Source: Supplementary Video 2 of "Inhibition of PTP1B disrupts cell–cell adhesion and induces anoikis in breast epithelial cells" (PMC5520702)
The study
The authors examine where PTP1B is expressed in breast tissue and what happens to breast epithelial cell lines, grown flat or in 3D gel, when PTP1B is blocked with a small-molecule inhibitor or knocked down.

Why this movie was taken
It compares treatments in 3D culture. D492, a human breast epithelial cell line with stem cell properties, was embedded in Matrigel (reconstituted basement membrane), where it forms branching structures. After about 10 days the drugs were added and imaging began. Three labelled panels, left to right: DMSO (solvent control); CPT (camptothecin, a known apoptosis inducer; 10 or 20 µM, the paper gives both); PTP1B inhibitor (32 µM). Greyscale transmitted light, 20x objective, no fluorescent marker. One frame every 10 min; printed clock (hr:min) runs from 00:00 to 49:40. Scale bar 100 µm.

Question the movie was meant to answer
How do the shape of the structures and the appearance and movement of their cells compare over time between the three treatments?

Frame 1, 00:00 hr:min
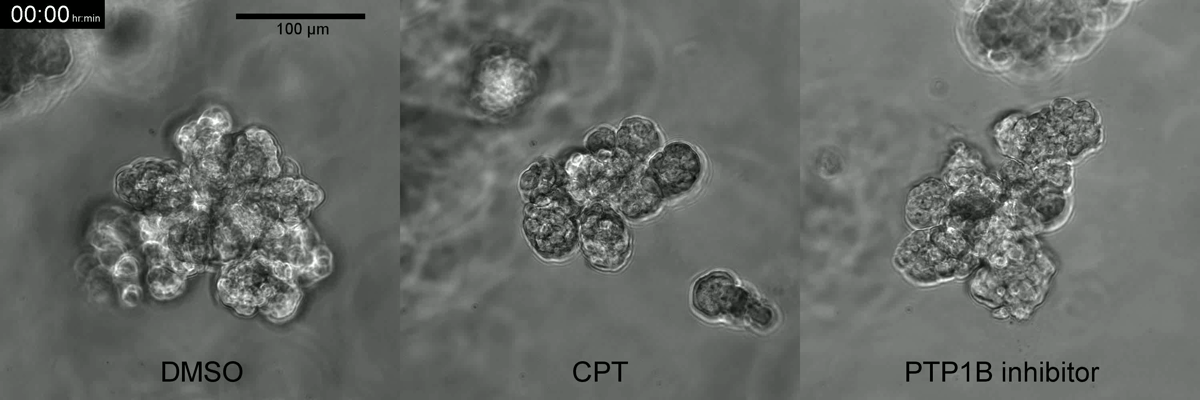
Each panel shows a small multicellular breast epithelium grown from D492 cells, which in other work give rise to both luminal and myoepithelial cells and build branches resembling the gland's terminal ducts and lobules (PMC8858314). The cells normally hold together through cadherin junctions and grip the surrounding laminin-rich matrix through integrins. Buds extend as cells divide, rearrange and push into the gel, while matrix contact and growth-factor signalling keep them alive. PTP1B removes phosphates from tyrosines on growth-factor receptors and on adhesion and Src-family signalling proteins, so blocking it could alter growth, cohesion, motility or survival. Camptothecin provides a death reference: it traps topoisomerase I on DNA, causing breaks mainly in replicating cells, so its effect may build over hours.

At the start, all three structures are cohesive and lobed, with cells packed into buds around a common centre and mostly continuous borders against the gel. They are not identical: the DMSO structure is the largest, about 200 by 170 µm, and has rounded, partly out-of-focus cells along one side; the CPT structure, about 150 by 125 µm, has smoother, rounder lobes; the inhibitor structure, about 165 by 175 µm, is more irregular. These are starting differences between individual structures, so each is best judged against itself. Motility cannot be read from one frame.

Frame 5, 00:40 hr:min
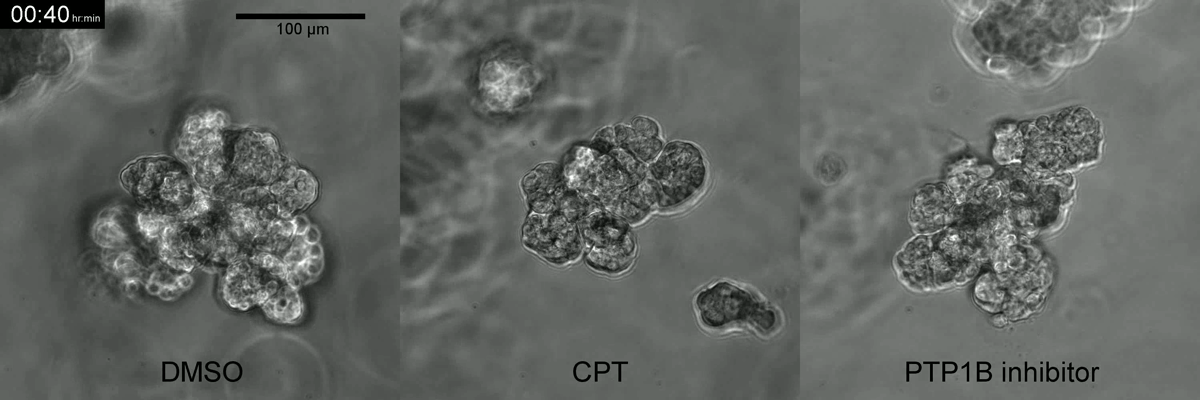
All three epithelia are actively remodelling, their cells shifting past one another within buds while the structures stay joined. In DMSO, the lower bud changes outline progressively as a smaller rounded lobe at its outer end becomes more distinct, and the neighbouring bud now shows a row of rounded cells, although some of that may be cells moving through the focal plane. The CPT buds also change shape and their clefts shift. In the inhibitor structure, the lower lobe becomes rounder and more compact, and the upper lobe is more sharply set off from the body.

Changes within 40 minutes with little overall enlargement suggest movement rather than growth, probably actomyosin contraction with continual turnover of cadherin and integrin contacts. Motility in all three panels means neither drug has visibly stopped the cells' machinery yet. I see no widespread blebbing or fragmentation, so the CPT structure shows no clear apoptosis, consistent with DNA damage needing hours to commit cells to death.

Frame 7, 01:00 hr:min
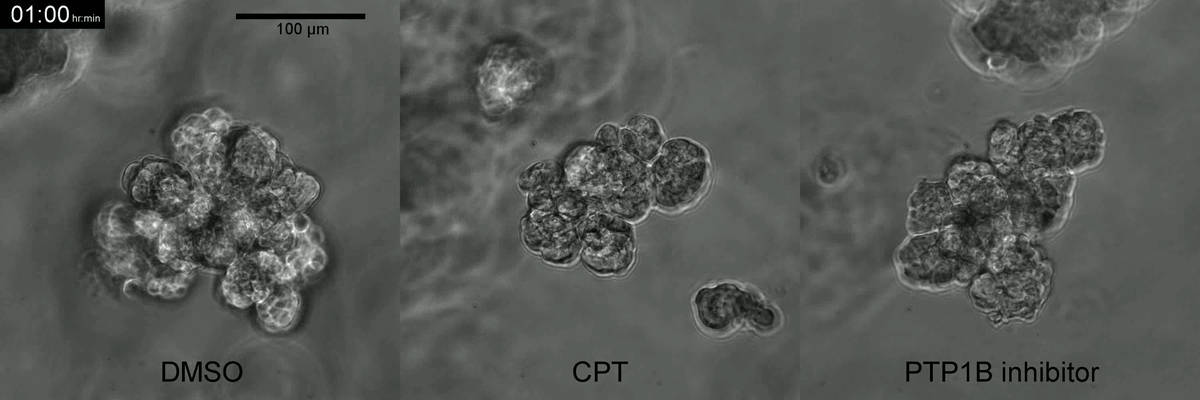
The cells at the tip of the inhibitor structure's lower lobe are remodelling their surface quickly. One small rounded protrusion sat there at 00:40 and a second, roughly 12 µm wide, appeared farther along the margin by 00:50. By 01:00 the second is gone, while the first persists but has become irregular. A protrusion that comes and goes within 10–20 minutes fits a large bleb, where cortical actomyosin pressure pushes out membrane and a rebuilt cortex pulls it back. It could instead be a small cell rounding out and being drawn back in, or moving out of focus, since focus and illumination also shift at 01:00. The absence of visible shedding argues against committed apoptosis, and one lobe cannot establish a drug effect.

The other two epithelia keep rearranging. In DMSO, the outer lobe of the lower bud stands out further, with cell outlines clearer. In CPT, the small upper bud separates into more distinct lobules and the lower bud rounds out. All three structures stay joined and similar in size, so cohesion is intact and camptothecin damage still has no visible consequence.

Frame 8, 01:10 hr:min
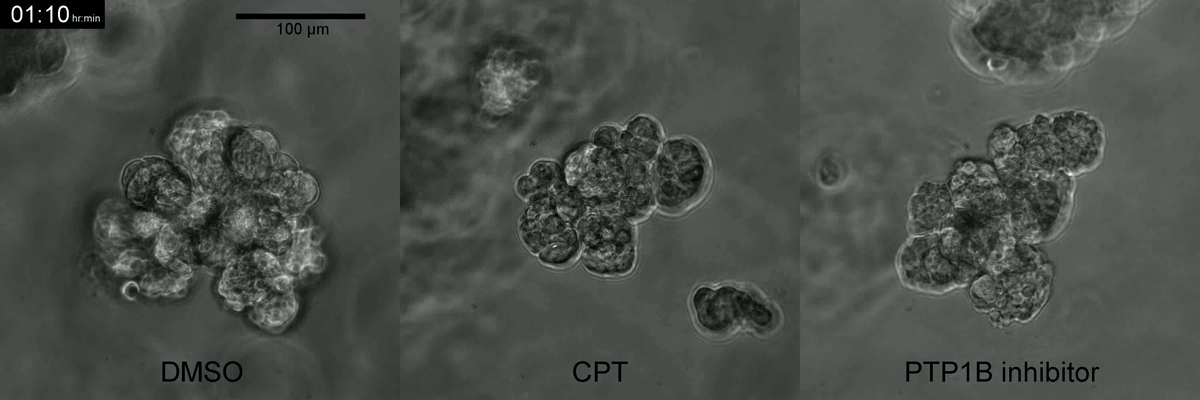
The cells within individual buds keep changing neighbours while all three epithelia stay joined and about the same size. In the inhibitor structure, the middle upper bud shows a rounded cell outline, roughly 10 µm wide, where its edge looked like a continuous band ten minutes earlier. The adjoining upper lobe also becomes rounder at its end. A cell may be sliding to the surface or rounding up, perhaps before division, but no division is visible and a modest focus shift across the panels could also sharpen such outlines.

In CPT, the small buds on one flank become more separate and rounded while the lower bud broadens. This fits local shifts in cortical tension and cell-cell adhesion, with cohesion maintained. The lower inhibitor lobe keeps its uneven margin without obvious shedding. Neither drug yet produces a clear difference from DMSO, whose buds also keep reshaping.

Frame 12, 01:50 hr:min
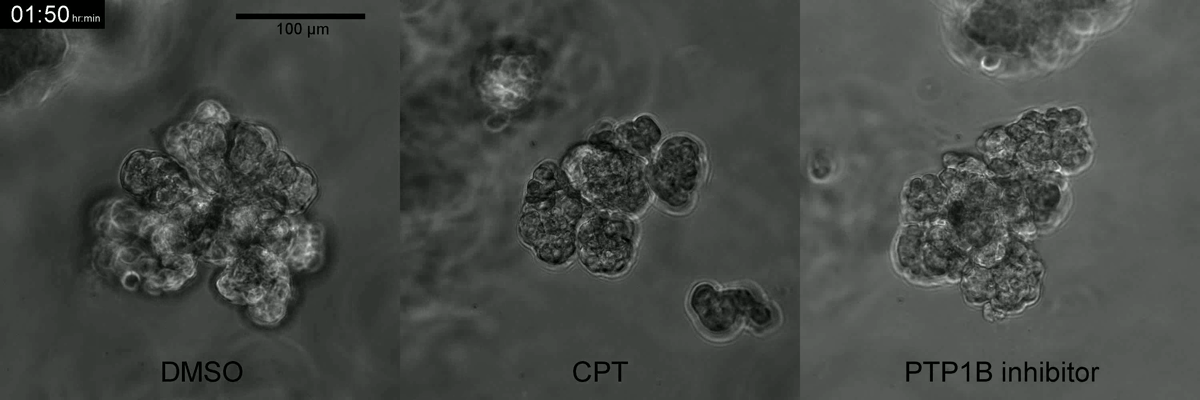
The cells of the inhibitor-treated upper lobe are loosening their shared smooth surface. At 01:10 a mostly even border enclosed the lobe. Individual cells then bulge outward, giving a scalloped edge by 01:50, and a groove now divides the lobe into clusters. The neighbouring middle bud flattens over the same period. Locally higher cortical tension or weaker cell-cell adhesion could do this, and blocking PTP1B could plausibly affect both, but cells turning through the focal plane could contribute. The cells stay attached with no clear shedding, so this is not yet evidence of death.

The other epithelia reshape as well. In DMSO, the upper bud narrows and a small rounded tip emerges late. In CPT, the central lobe becomes rounder and the outer lobe narrows, while the small flank buds that looked more separate earlier are drawn back against their neighbour, so that separation was transient. Camptothecin has not visibly stopped motility or caused breakdown.

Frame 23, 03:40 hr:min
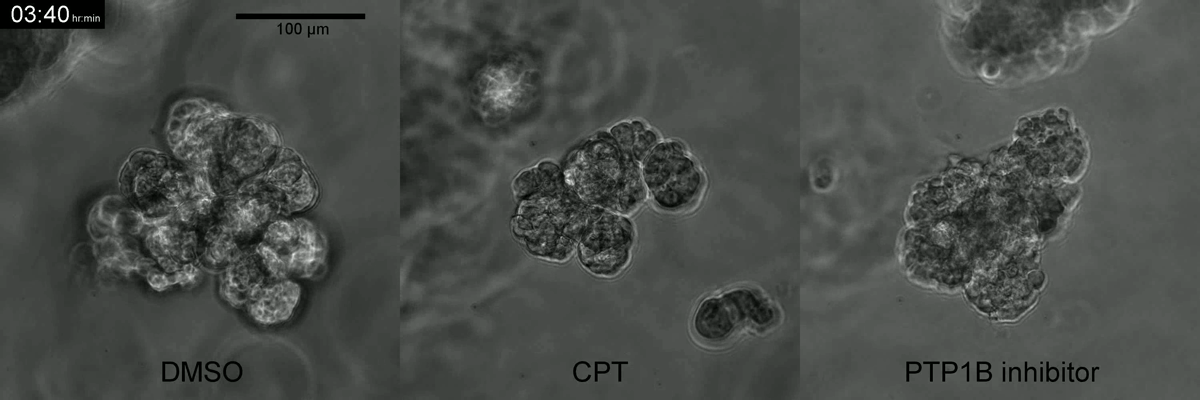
The inhibitor-treated epithelium is losing its division into separate buds. From about 02:10 to 03:00 the cells beside the clefts round up and bulge at the surface. The grooves between the middle bud and its neighbours then become shallower, until by 03:40 one uneven, granular mass runs across them. The flank lobe also loses its smooth outer border, while the upper lobe stays recognisable. Cells still shift within the mass, but at only about half the speed seen in the other two structures. They are probably losing the coordinated junctional and cortical tension that keeps each bud compact. Altered adhesion signalling after PTP1B block could cause this, as could early cell stress. The mass is still joined, with no clear shedding, so death is not established, and a focus change could hide some clefts.

The DMSO cells also rearrange, but their buds stay distinct: the upper bud broadens into a rounded lobe. In CPT, the outer lobe rounds up and the upper bud briefly shows a beaded row of cells, yet clefts persist. The inhibitor structure is thus the first to diverge, though it is only one structure.

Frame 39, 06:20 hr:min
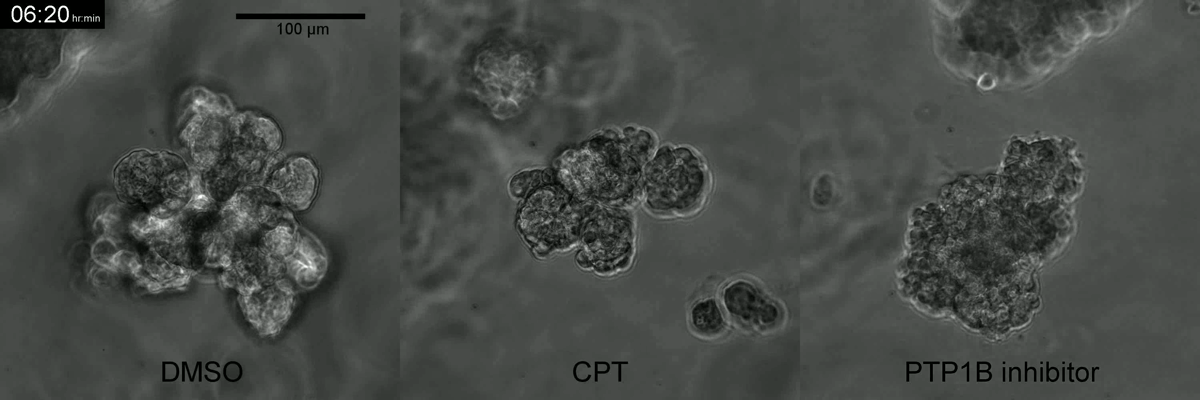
The inhibitor-treated epithelium has now lost most of its bud architecture, and its outer cells are rounding individually. A cell about 15 µm across that stood out on the lower lobe until 04:30 is less prominent by 05:00 and then merges into the margin, so it was not visibly shed. The cleft behind that lobe fades between 05:00 and 05:50. By 06:20 bead-like cells line nearly the whole border, and the upper lobe, still distinct, has become knobbly at its tip. The whole outline is about a tenth smaller than at the start. Raised contractility could give both compaction and rounding, and fibroblasts lacking PTP1B do contract more strongly (PMC4728310), but early stress is an alternative. Without clear fragmentation, death remains unproven.

The DMSO cells keep their buds: two flank buds stand out more, and the lower one lengthens and tapers. In CPT, the lower bud squares off by 05:00, then rounds again against its neighbour. Its margin and the upper buds' become bumpier, perhaps early camptothecin stress, though reshaping continues. A small separate CPT cluster changes abruptly: small bodies swell at its edge from 05:30, and at 06:10 one lobe is a compact dark body beside its neighbour, with a pale, thin-walled sac where it had bulged. Local cell death with a fluid-filled bleb could do this, or loss of contact with rotation.

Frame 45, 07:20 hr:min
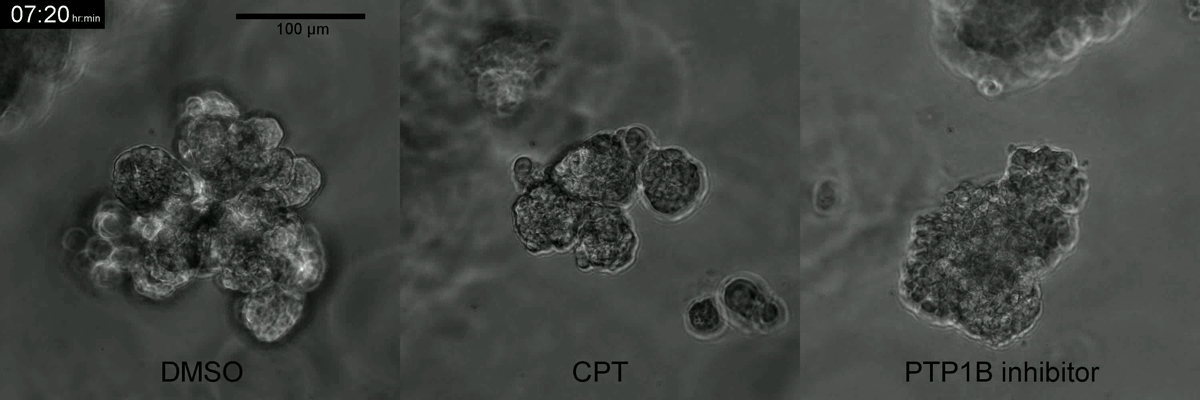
The inhibitor-treated epithelium has nearly stopped reshaping at the scale of whole buds, while both other epithelia still remodel. Its outline and remaining notches barely change over the hour, and rounded surface cells shift only slightly. Bodies a few micrometres across persist at the upper lobe's edge. They could be blebs, cell fragments or debris, so they hint at injury without proving death. Loss of coordinated contractility and adhesion probably explains the stalling, through altered PTP1B signalling or general toxicity.

In DMSO, the tapered lower bud gradually rounds above a narrower neck, and a flank bud draws in against the upper one, as expected where cells pull together through intact junctions. In CPT, the central lobe's bumpy upper margin smooths into a dome while a small cell cluster gathers beside it, and a small flank bud narrows into a rounded knob. That reversal weakens my earlier suggestion of camptothecin stress there, though the lower lobes remain rough.

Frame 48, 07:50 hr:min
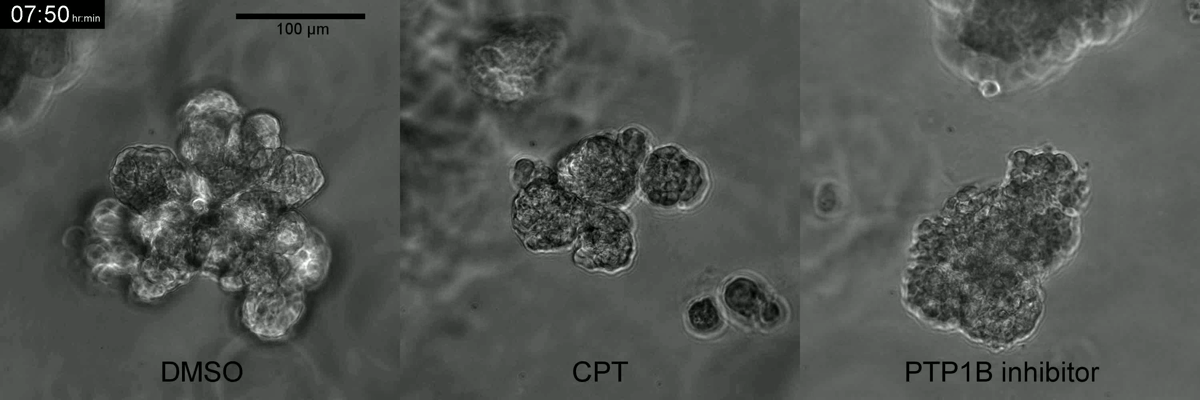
The DMSO epithelium is still exchanging cells and redrawing boundaries between buds, at a pace the inhibitor-treated one no longer shows. One side of its upper bud narrows within ten minutes into a rounded knob, about 25 µm across, and a cleft then deepens beside it. The adjoining flank bud does the reverse: its two overlapping contours give way to one broader, angular lobe by 07:40. Splitting and merging side by side, without clear growth, fit actomyosin tension acting through junctions that are continually remade, though rotation of buds could contribute.

In CPT, cells inside the outer lobe shift and the lower bud's margin becomes smoother and rounder, which further weakens the case for early camptothecin stress there.

The inhibitor-treated epithelium keeps its outline and rounded surface cells, so its stalling persists. At the edge of a neighbouring structure in that panel, a rounded body about 12 µm wide becomes more distinct, perhaps a cell being extruded or a large bleb; it has not visibly detached.

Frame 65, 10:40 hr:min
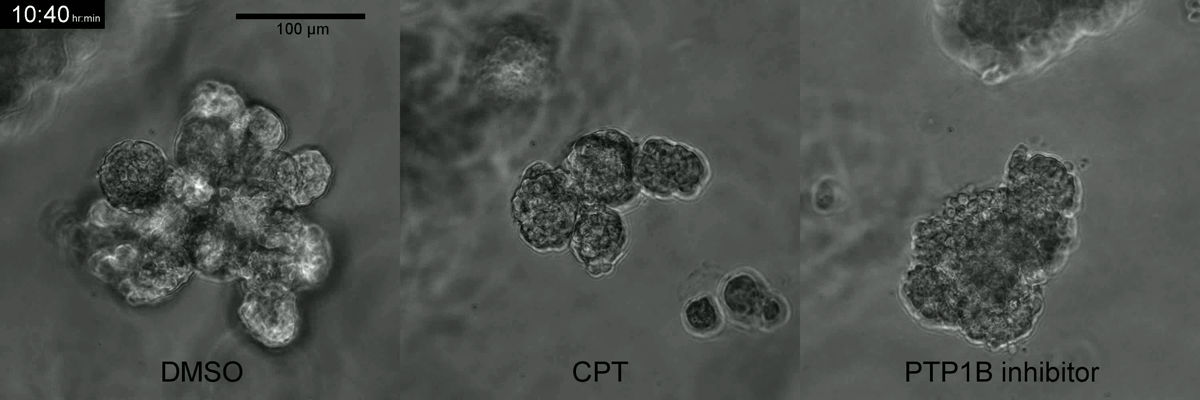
The two epithelia outside the inhibitor panel are still pulling their cells into new groupings. In DMSO, the upper bud's knob merges into a broad dome by about 08:50, then separates again by 10:40. The neighbouring flank bud rounds into a compact ball set further out, and the lower bud stands out on a clearer neck. This reversible merging and splitting suggests that junctions and actomyosin tension are continually renewed. Slight outward spread could include growth, but no division is visible.

In CPT, the two small buds are absorbed into the larger lobes, leaving four rounded lobes, while the outer one lengthens. Cohesion and motility therefore persist, with no visible camptothecin death, although rotation could hide a small bud.

The inhibitor-treated epithelium keeps its overall outline, but its surface cells look more individually beaded, consistent with continued loss of tight packing. The rounded body on its neighbour flattens into the margin from about 08:50, which favours a retracting bleb or cell over completed extrusion. Death remains unproven.

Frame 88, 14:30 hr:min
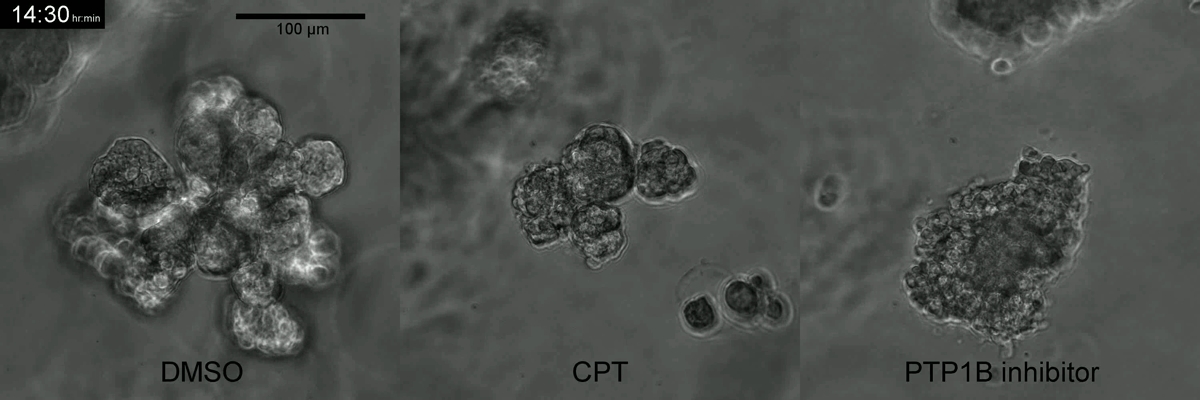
The camptothecin-treated epithelium is beginning to lose ground: its outer lobe shortens by roughly a tenth, and its lower and flank lobes turn bumpy and subdivide, mostly after 13:00. Its cells also move past one another more slowly than those in DMSO, whereas the two had kept pace until about 10:00. Replication-linked DNA damage could now be weakening cohesion or shrinking cells, though lobe rotation could also shorten the profile. Without clear fragmentation, apoptosis is not established. In the small separate cluster, the pale sac has become a smooth, rounded shell around an empty-looking space, which fits a fluid-filled bleb or lifted basement membrane.

In DMSO, the flank ball broadens and becomes angular, the lower bud pinches into an inner and outer lobe, and rounded cells spread along the lower flank. Vehicle-treated cells thus still move vigorously, and loose-looking cells alone do not signify injury.

The inhibitor-treated upper lobe, the last clear bud, becomes ragged and flows into the granular mass, consistent with further loss of cohesion. On its neighbour, a rounded body about 12 µm wide now barely touches the tip, so my earlier preference for retraction weakens; extrusion or a large bleb is possible.

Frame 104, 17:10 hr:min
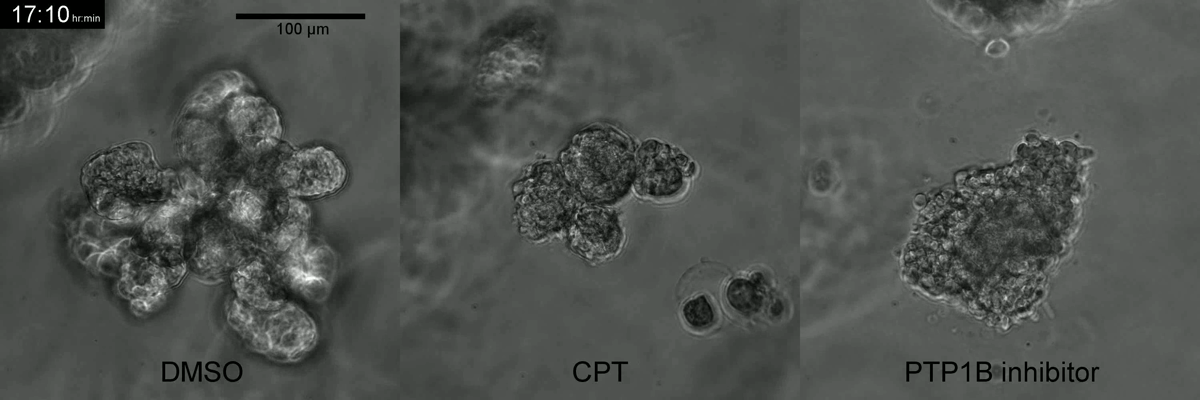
The inhibitor-treated epithelium is probably now giving up material as well as cohesion. More specks a few micrometres across lie in the gel beside its upper lobe and lower margin than at 14:30, and its border stays beaded. Blebs or fragments breaking from dying cells would fit, though debris drifting into focus could contribute. The rounded body on its neighbour now appears just clear of the tip, which strengthens extrusion or shedding over retraction. The mass itself keeps its shape and size, so it is not visibly collapsing.

In CPT, the outer lobe stops shortening but pushes out rounded bodies roughly 5–8 µm wide, which appear by about 16:20 and persist. The central lobe's margin roughens, while the lower lobe's subdivisions draw back into one rounded mass. Local blebbing may signal early apoptosis from accumulated DNA damage, but these cells still reorganise.

In DMSO, the lower bud's outer lobe swells and elongates as the constriction above it fills in, and the upper knob rounds out again. Vehicle-treated cells therefore remain motile and cohesive.

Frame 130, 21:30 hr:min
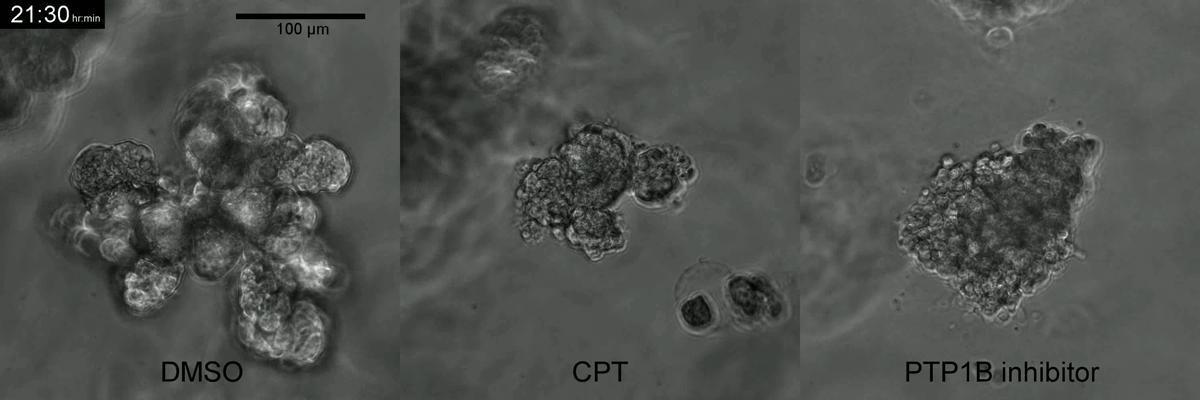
The camptothecin-treated epithelium is now losing its bud architecture, much as the inhibitor-treated one did many hours earlier. At 17:50 its flank lobe was already beaded, but the central and lower lobes were still rounded. From about 18:40 the cleft between the flank and lower lobes fades, and by 21:30 those two form one ragged, granular mass. The central lobe remains a rounded dome, though small bodies now stud its outer border. The outer lobe also keeps a rounded core, with a row of bodies roughly 5–8 µm wide along its free edge. Accumulated DNA breaks are probably pushing cells into apoptosis, whose rounding and blebbing would weaken junctions. The rounding inside the lower lobe at 17:10 was therefore only a temporary recovery, though widespread fragmentation is still not clear.

The inhibitor-treated mass keeps its size while surface cells bead further and a thin projection appears on one flank by about 19:50, possibly a retraction fibre or debris. This fits continuing loss of cohesion without coordinated movement.

The DMSO cells keep remodelling: the lower bud lengthens and folds into lobes, and a gap opens between the flank ball and the centre as inner buds round up, showing that active cohesion persists.

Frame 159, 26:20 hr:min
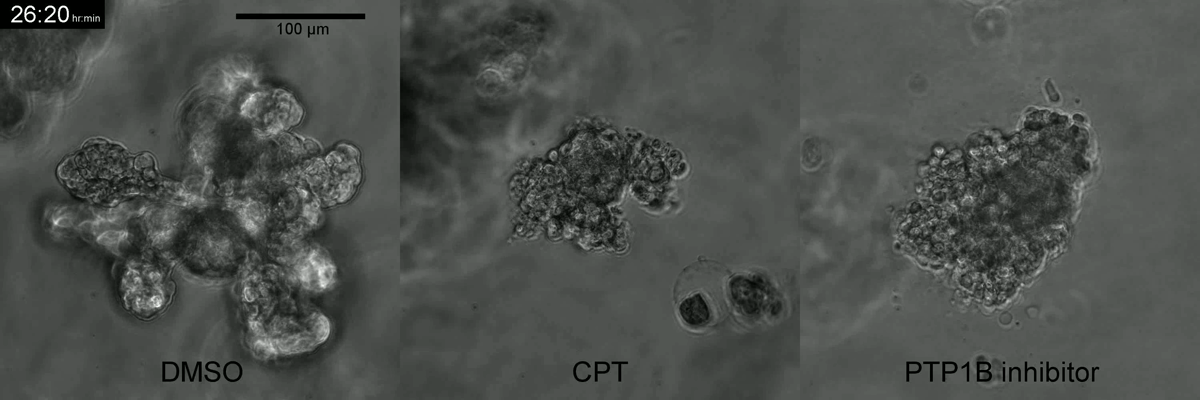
The camptothecin-treated epithelium is now breaking up its outer lobe. That lobe still had a rounded core at 21:30, then its surface cells bead apart and its contour breaks between about 23:20 and 26:20, leaving a cluster of separate bodies, some only a few micrometres across. The flank and lower lobes are a ragged mass of individually rounded cells, while the central lobe keeps a traceable dome under a beaded outer border. DNA damage has probably driven many cells into apoptosis, with failing junctions and cortical blebbing. The small bodies fit apoptotic fragments, but without a death marker individual deaths remain unproven.

The inhibitor-treated mass keeps its beaded surface but its cells spread apart slightly, adding somewhat under a tenth to its area, as expected if packing loosens or cells swell. Its thin flank projection disappears, and a rod-like body lies beside the upper lobe by 25:30, more likely drifting debris than a shed cell. The neighbour's tip leaves view while its rounded body remains, which supports detachment, though drift or refocusing may contribute.

The DMSO epithelium still moves tissue collectively: the flank ball stretches outward, the lower bud's end bends into a foot, and a central bud enlarges, probably as inner buds merge or rotate. Its cohesion and active contractility contrast with both drug-treated structures.

